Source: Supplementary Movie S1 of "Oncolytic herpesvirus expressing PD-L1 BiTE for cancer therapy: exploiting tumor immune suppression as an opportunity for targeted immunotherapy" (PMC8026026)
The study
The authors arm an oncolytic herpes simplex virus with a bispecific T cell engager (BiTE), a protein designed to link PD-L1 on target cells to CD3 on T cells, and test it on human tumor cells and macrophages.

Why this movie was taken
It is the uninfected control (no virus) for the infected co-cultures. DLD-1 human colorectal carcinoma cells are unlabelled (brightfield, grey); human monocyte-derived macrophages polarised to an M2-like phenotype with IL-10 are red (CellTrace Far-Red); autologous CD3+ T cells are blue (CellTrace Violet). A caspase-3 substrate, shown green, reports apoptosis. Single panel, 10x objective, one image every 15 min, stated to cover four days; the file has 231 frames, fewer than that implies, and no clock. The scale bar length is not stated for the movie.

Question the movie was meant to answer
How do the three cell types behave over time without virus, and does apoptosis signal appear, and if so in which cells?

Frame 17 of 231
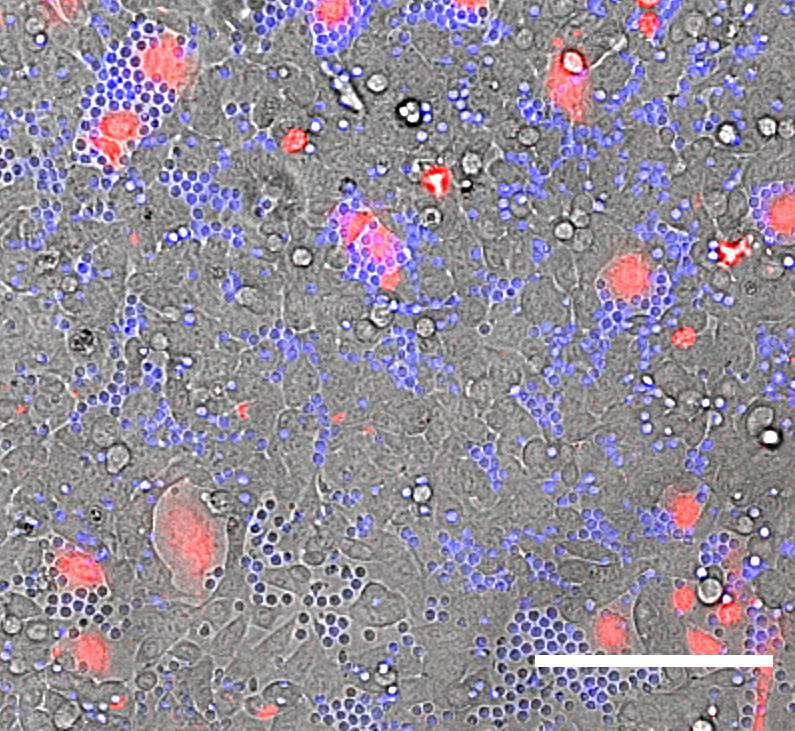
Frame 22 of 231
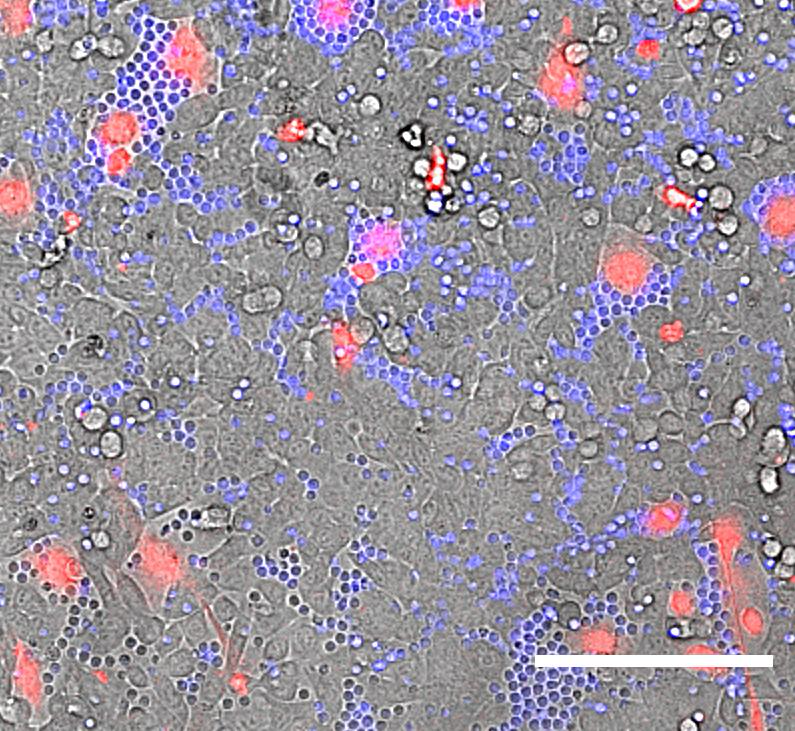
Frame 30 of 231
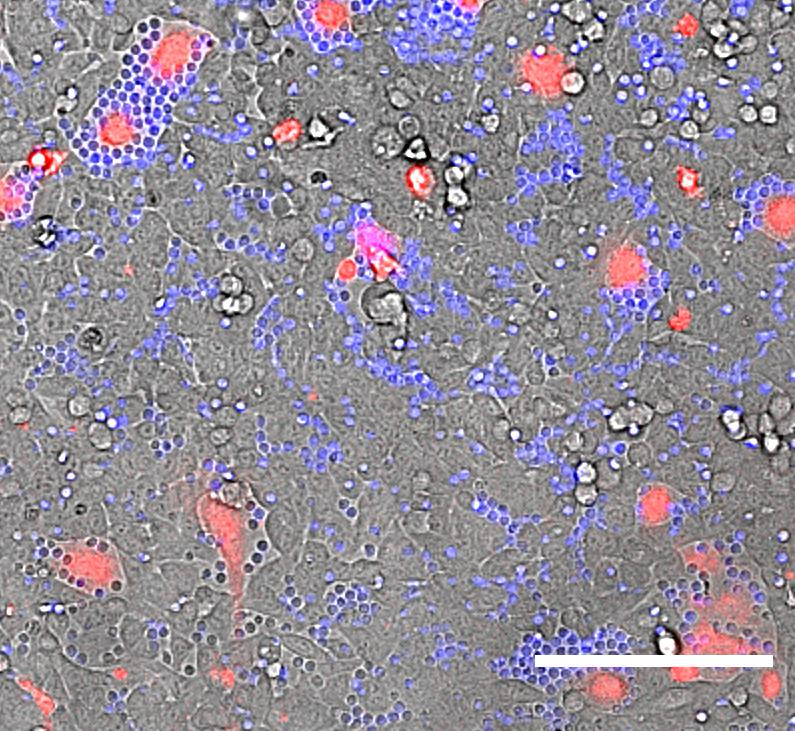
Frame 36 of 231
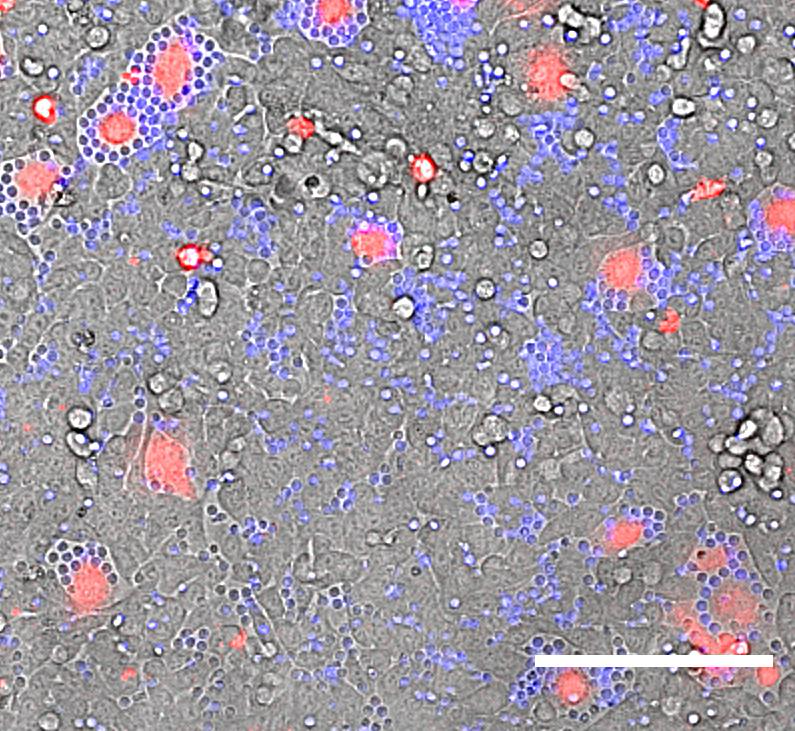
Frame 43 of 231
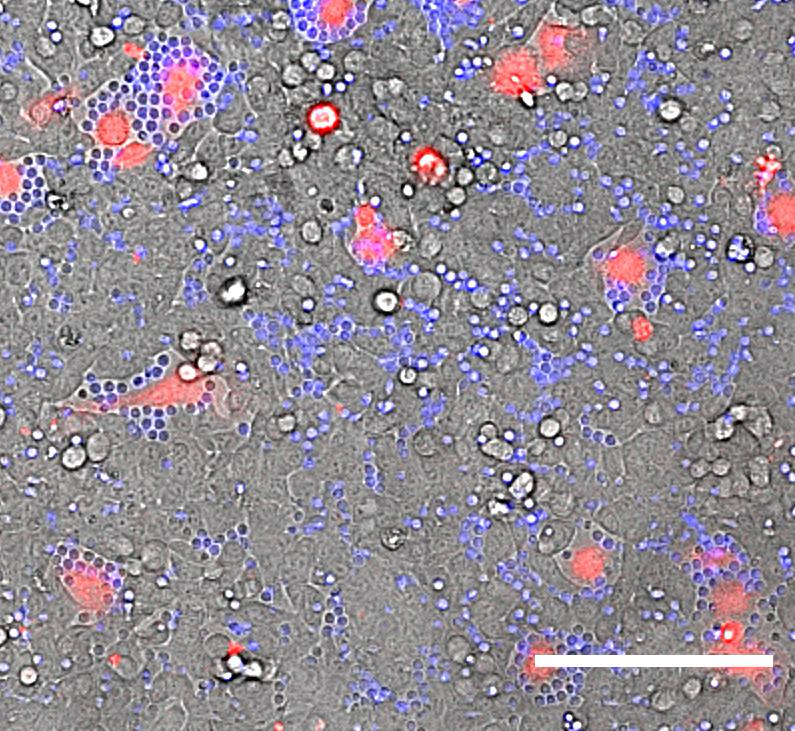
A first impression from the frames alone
Macrophages may hold holes open in the tumor sheet, creating T-cell pockets at substrate level. Seen: in the first frames, T cells in tumor-free gaps are dark, evenly spaced and bounded by a pale tumor border. Later, when most gaps have closed, the same appearance remains mainly around macrophages: the multi-macrophage upper-left island and the smooth, nearly circular ring around the large left macrophage (frames 110-139). The macrophage label fills only the cell bodies, not the whole pocket. Inference: the pale outline could be the edge of the epithelium rather than a shared macrophage lamella, with macrophages resisting gap closure and T cells filling the low ground. T cells left behind when the lower-left macrophage moved (frames 14-17) fit this. The notes favored T cells tucked beneath lamellae; this alternative makes different predictions and would mean M2-like macrophages shelter lymphocytes physically.

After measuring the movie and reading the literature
T cells keep low ground around few macrophages
In one uninfected culture, after cancer cells had closed most gaps, T cells sitting low on the dish were found almost only around two macrophage sites, and at one of them the low space had closed while the macrophage was away and opened again after it came back.

The cause could not be tested: no movie removes a macrophage from a closed sheet, and no marker shows membrane. None of the three other movies repeats the late pattern, because none keeps a closed sheet.

What is seen is real. T cells with dark centres and pale halos lie low, in ground free of tumor cells. Frame 1 has 416, about half within 45 px of a macrophage, close to chance (0.51 against area share 0.43). By frames 99-139 about 40-65 remain, 0.94-1.00 of them near macrophages, against shares of 0.28-0.37. T cells already crowded macrophage edges at the start; later the distant ones lose the dark appearance. However, few macrophages are involved: 10 of 14 had five or more dark T cells beside them at frame 1, but 2 of 9 at frames 110 and 125, and 2 of 8 at 139. Those are the upper-left island and the left macrophage. The named right-hand pair has bright T cells by then.

The reader's model says macrophages hold early holes open. For the upper-left island that remains possible, since it is present in every frame viewed. For the left macrophage it is not enough. Its site held 18 dark T cells at frame 41. It then left, and the count fell to 0 at frame 65. It returned by about frame 70 and the count climbed to 21 by frame 98 (images). The low space closed and re-formed. My earlier wording, that this happened at a new place, was wrong. This is one cycle in one cell, so macrophage control is suggested, not shown.

Is the pale rim epithelium or macrophage? At frames 17 and 53-56 the same macrophage has a smooth pale rim around its own flange with few T cells, so the rim alone does not tell. The best hint comes from the paper: with macrophages and T cells but no tumor cells, T cells fill the spaces between spread macrophages (Supplementary Figure 15). Parental-virus cultures look alike. Both favor T cells beside macrophages in open ground, as the reader proposed, over T cells under lamellae; the red-label test could not decide.

The paper shows the island in Figure 6D without comment. Lymphocyte clusters on macrophages are known. What is left as new is the single re-forming pocket. Membrane-labelled macrophages, confocal stacks and more fields are needed.

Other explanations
1. Early hole merely held open since the start (the reader's literal model). Against at the left site: it closed and re-formed, about 0.1 there. The upper-left island is present in every frame viewed from 1 to 231, so it stays possible there, about 0.5.
2. T cells beneath a macrophage lamella (the notes' model), about 0.3. For: at frames 17 and 53-56 the left macrophage's own flange has a smooth pale outline, and dark T cells are seen through red haze in the island. Against: Supplementary Figure 15 and S2; no red excess at 18-24 px (-0.34 +/- 0.24), though +0.32 +/- 0.18 at 14-18 px. That red test is weak: it also gave no excess beyond 12 px at frame 56, where a flange is visible. Beside the macrophage in open ground about 0.55; on top or other about 0.15.
3. Ordinary macrophage-T-cell attraction, about 0.6 as a contributor. The near-edge excess at frames 1-15 fits; it does not explain the low plane.
4. Chance overlap of a few surviving gaps with macrophages, about 0.15. The p values treat clustered T cells through whole-pattern shifts, but only two sites drive the late result.
5. Focus or contrast. Contrast rises steadily (Laplacian variance 73.8 to 140.8) and focus is tilted. It may explain the loss of dark T cells after frame 143, not dark and bright T cells side by side at frames 92-139. Under 0.1 for the main pattern.

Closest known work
Nearest opened: PMC6115886 (passages), human monocyte-macrophage and lymphocyte clusters needing ICAM-1 in influenza-exposed PBMC. Same: lymphocytes gather on macrophages. Differs: no tumor sheet, no low tumor-free pocket, no time course of one macrophage leaving and returning. Left as new: one closing and re-forming of such a pocket. PMC12494938 and PMC4652551, openings only: live imaging of T cells with macrophages or stroma in tumors. Peranzoni 2018 seen only as a citation in PMC9101481, not read. Lymphocytes crawling beneath adherent cells is known from memory; the searches returned no such paper for macrophages.

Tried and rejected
My first draft said the left macrophage rebuilt its pocket at a new place; a check shows that it came back to the site it held at frame 41, so that claim is withdrawn. It also said 'macrophages' in general; the count (2 of 9, 2 of 9, 2 of 8 objects late) does not allow it. The first detector was too permissive (1080 hits) and was replaced. Pocket solidity did not separate macrophage pockets from free patches (0.69 against 0.66 early; only 1 free patch late), so roundness is a visual judgement. Red signal in the pocket was inconclusive, with too few matched pixels in the outline test. Tracks are not drift-corrected (steps up to 35 px).

